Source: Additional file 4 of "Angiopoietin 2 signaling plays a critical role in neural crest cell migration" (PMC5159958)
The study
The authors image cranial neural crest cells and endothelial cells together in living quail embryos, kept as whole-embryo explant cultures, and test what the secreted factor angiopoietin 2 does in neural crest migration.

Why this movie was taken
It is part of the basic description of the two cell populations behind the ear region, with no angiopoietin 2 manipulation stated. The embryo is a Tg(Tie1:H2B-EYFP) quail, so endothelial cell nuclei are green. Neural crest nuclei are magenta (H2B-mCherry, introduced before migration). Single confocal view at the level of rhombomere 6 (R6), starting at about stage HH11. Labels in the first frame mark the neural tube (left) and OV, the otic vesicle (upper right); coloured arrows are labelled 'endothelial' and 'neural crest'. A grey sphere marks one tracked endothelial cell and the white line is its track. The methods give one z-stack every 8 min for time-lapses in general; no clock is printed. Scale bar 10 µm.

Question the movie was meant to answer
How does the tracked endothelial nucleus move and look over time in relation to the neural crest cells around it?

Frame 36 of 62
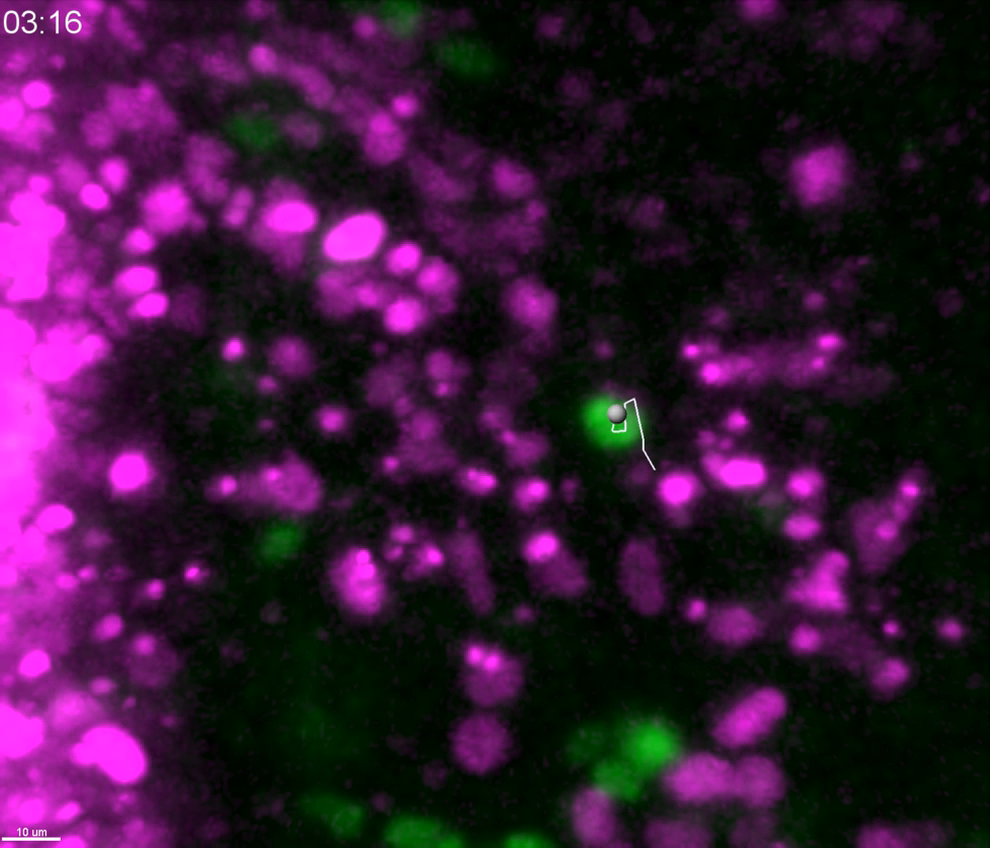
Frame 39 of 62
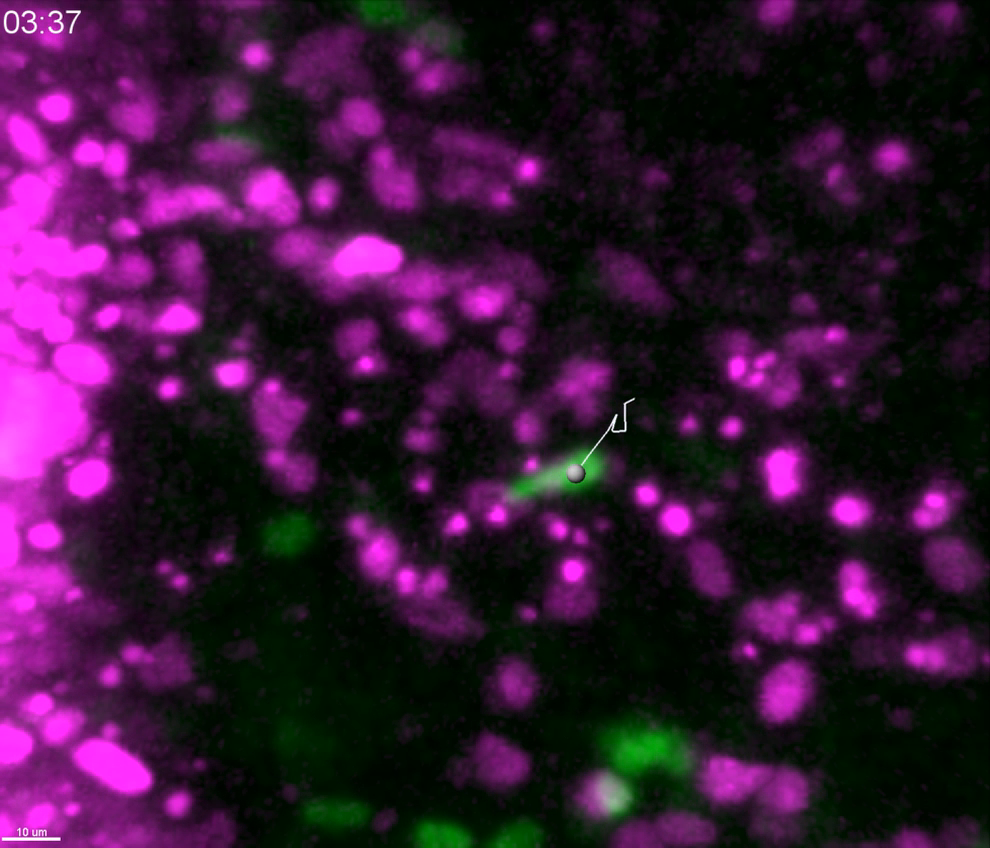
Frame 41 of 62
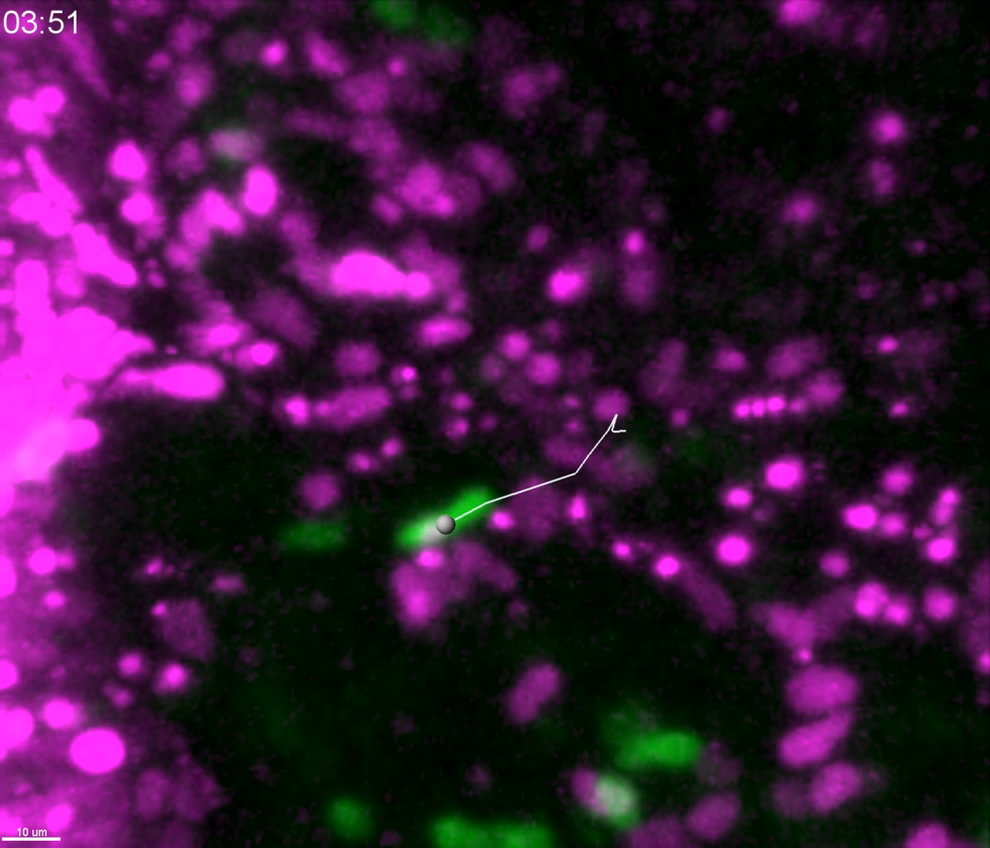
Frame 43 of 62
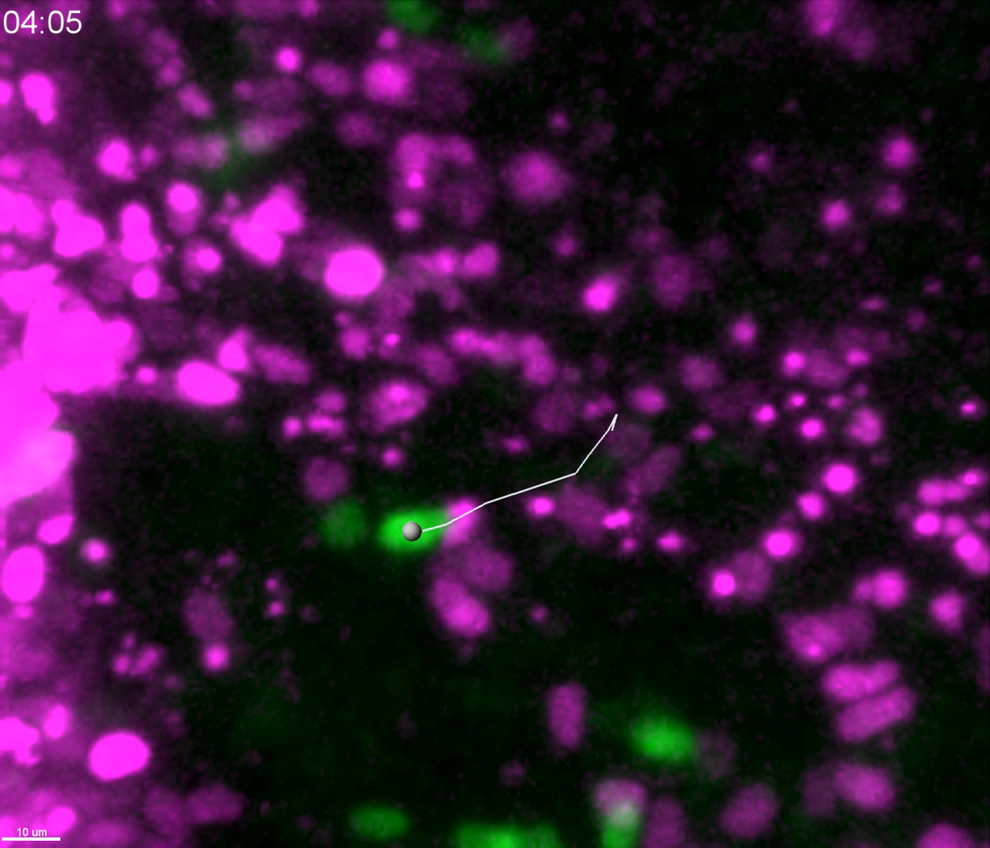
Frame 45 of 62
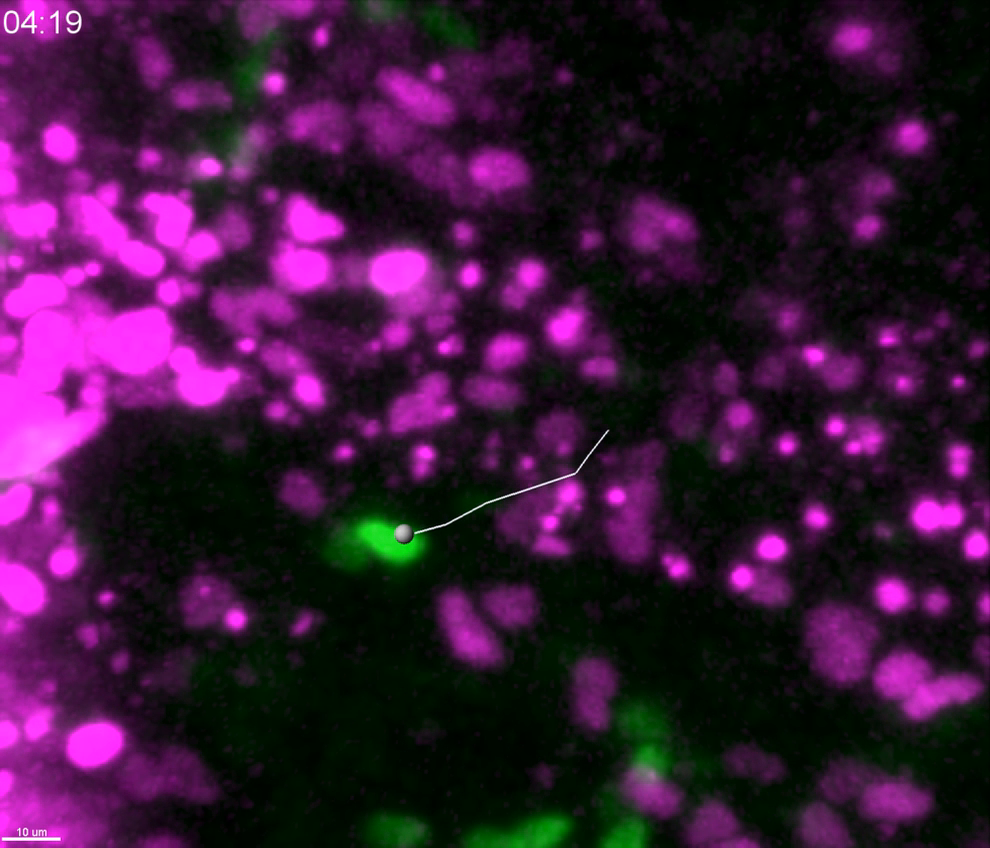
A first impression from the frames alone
Small bright crest bodies ride with dim intact crest nuclei. Seen: compact bright bodies stay beside or over dim crest nuclei while these move, for about 20-40 min in several cases. Random depth overlap should separate sooner. Inference: migrating crest cells may take up or carry debris from neighbouring crest cells, so the stream may clean itself before professional phagocytes act. Micronuclei within a damaged cell would look similar.

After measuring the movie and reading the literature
Bright specks travel with some migrating crest nuclei
In one movie of a living quail embryo, four hand-picked cases show bright specks that look like pieces of dead nuclei staying beside dim neural crest nuclei for roughly half an hour or more while these move, but whether the crest cells had swallowed or merely touched the specks was not testable.

The tests that would decide the interpretation cannot be run here: there is no membrane, depth, second crest colour or lysosome signal. What follows is therefore about movement only.

Crest nuclei in this movie carry a histone label. Intact nuclei look dim and broad; collapsed ones look like small, very bright beads, and several nuclei break into beads early on. In 4 hand-picked pairs, a bead later stays beside a dim nucleus while that nucleus moves. In the clearest pair, dim label is beside the bead in 23 of 23 frames, but four of its links are jumps of about 55 px. The strict unbroken runs are 42 and 35 min; the full 2.6 h holds only if every link is right. Two pairs last about 28 min by eye, and in the fourth a second bead merges in, so which bead is followed is unsure. This matches the first reader's 20-40 min.

In a separate set of 39 automatic tracks, dim label lies round the bead 62% of the time against 24% for shifted tracks, and persists six frames in 65% against 15% when the bead is given another's movement. Glare does not produce this. Against it, 9 of 39 beads are mostly alone, and a bead I judged free by eye still passed in 9 of 14 frames. The test shows dim label nearby more than expected, not a bond with one nucleus, and the clearest pair is not in that set.

The best reading is debris of dead crest cells touching, stuck to or inside living neighbours, about 55%, with uptake itself about 30%. Beads hold much label relative to their partners (median ratios 0.76 and 0.53), which argues against micronuclei, but the per-frame ratio ran from 0.25 to 3.2 because the partner outline is unstable, so this is weak. No bead was followed from a dying donor into a recipient; frames 16-18 of the clearest pair fit pick-up or two cells parting. No bead shrank. Shared flow remains a serious rival at about 20%. Self-cleaning before macrophages act is untested.

None of four other movies could test it. The paper's two figures of this experiment show beads without comment, and its text does not mention death or debris. Electroporation may have killed the donors. Engulfment by ordinary cells is known (abstract); a zebrafish crest report is recalled but was not found or opened. The observation is sound for a few cells; the biology behind it is a modest, unproven lead.

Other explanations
1) Shared flow, depth overlap or chance neighbours in a crowded stream: about 20%. For: the free-looking bead passes the cover test in 9/14 frames; pair A needs four large-jump links; borrowed displacements come from beads that may lie elsewhere in the flow. Against: 62% vs 24% and 65% vs 15%; pair A lies in sparse tissue and turns with its partner.
2) Micronucleus or ejected chromatin of the same, damaged cell: about 15%. For: lasting proximity, multi-piece beads in pair B. Against: bead/nucleus signal ratio median 0.76 (A) and 0.53 (D), high for lost chromosomes. But per-frame ratios run 0.25-3.2 because the nucleus outline is unstable, so this is weak evidence; small beads are not covered at all.
3) Dying cell, bright piece plus dim remnant of the same cell: about 7%. Against: partner brightness steady (mean 75-102) and it elongates like migrating nuclei. Its measured area is too variable to use.
4) Reporter aggregates in the cell's own lysosomes, or the carrier is a macrophage: about 3%. Against: beads resemble fragments of dying nuclei; the carrier nucleus is crest-labelled.

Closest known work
Opened: only PMC8060502 (keyword search), a review of phagocytosis by peripheral glia; the keywords returned only its reference list, so it does not test the claim. Same theme: debris clearance by non-professional cells; differs: mature glia, no migrating crest or bird embryo read. Not opened: PMC5712531 (abstract), fibroblasts, endothelial and epithelial cells can clear apoptotic cells, in a fly ovary review; PMC4680872 (abstract), apoptosis of chick cranial crest under high glucose, no clearance mentioned in what was shown. Zhu et al. 2019 (Cell), zebrafish migrating crest phagocytosing dead cells: recalled from memory, not found by title search, NOT opened, a lead only. Left as possibly new: only that it might happen between crest cells in a quail head, and that is unproven.

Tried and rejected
First chance test used a mask that included the beads themselves and gave a meaningless 97%; replaced by the ring test with a halo control. Pair A as an unbroken 12-frame run: withdrawn, two further jump links (19->20, 27->28) show in the a check coordinates. Partner nucleus 'keeps its size': withdrawn (315-2983 px). Pair D's bead traced back to a free bead of frames 27-40: dropped, area falls from 934 to 348 px at frame 41 and identity is lost. Whole-field drift: no shift above about 13 px per frame found in frames 31-52. 'Cleans itself before professional phagocytes act': no macrophage marker and no clearance seen, not tested.

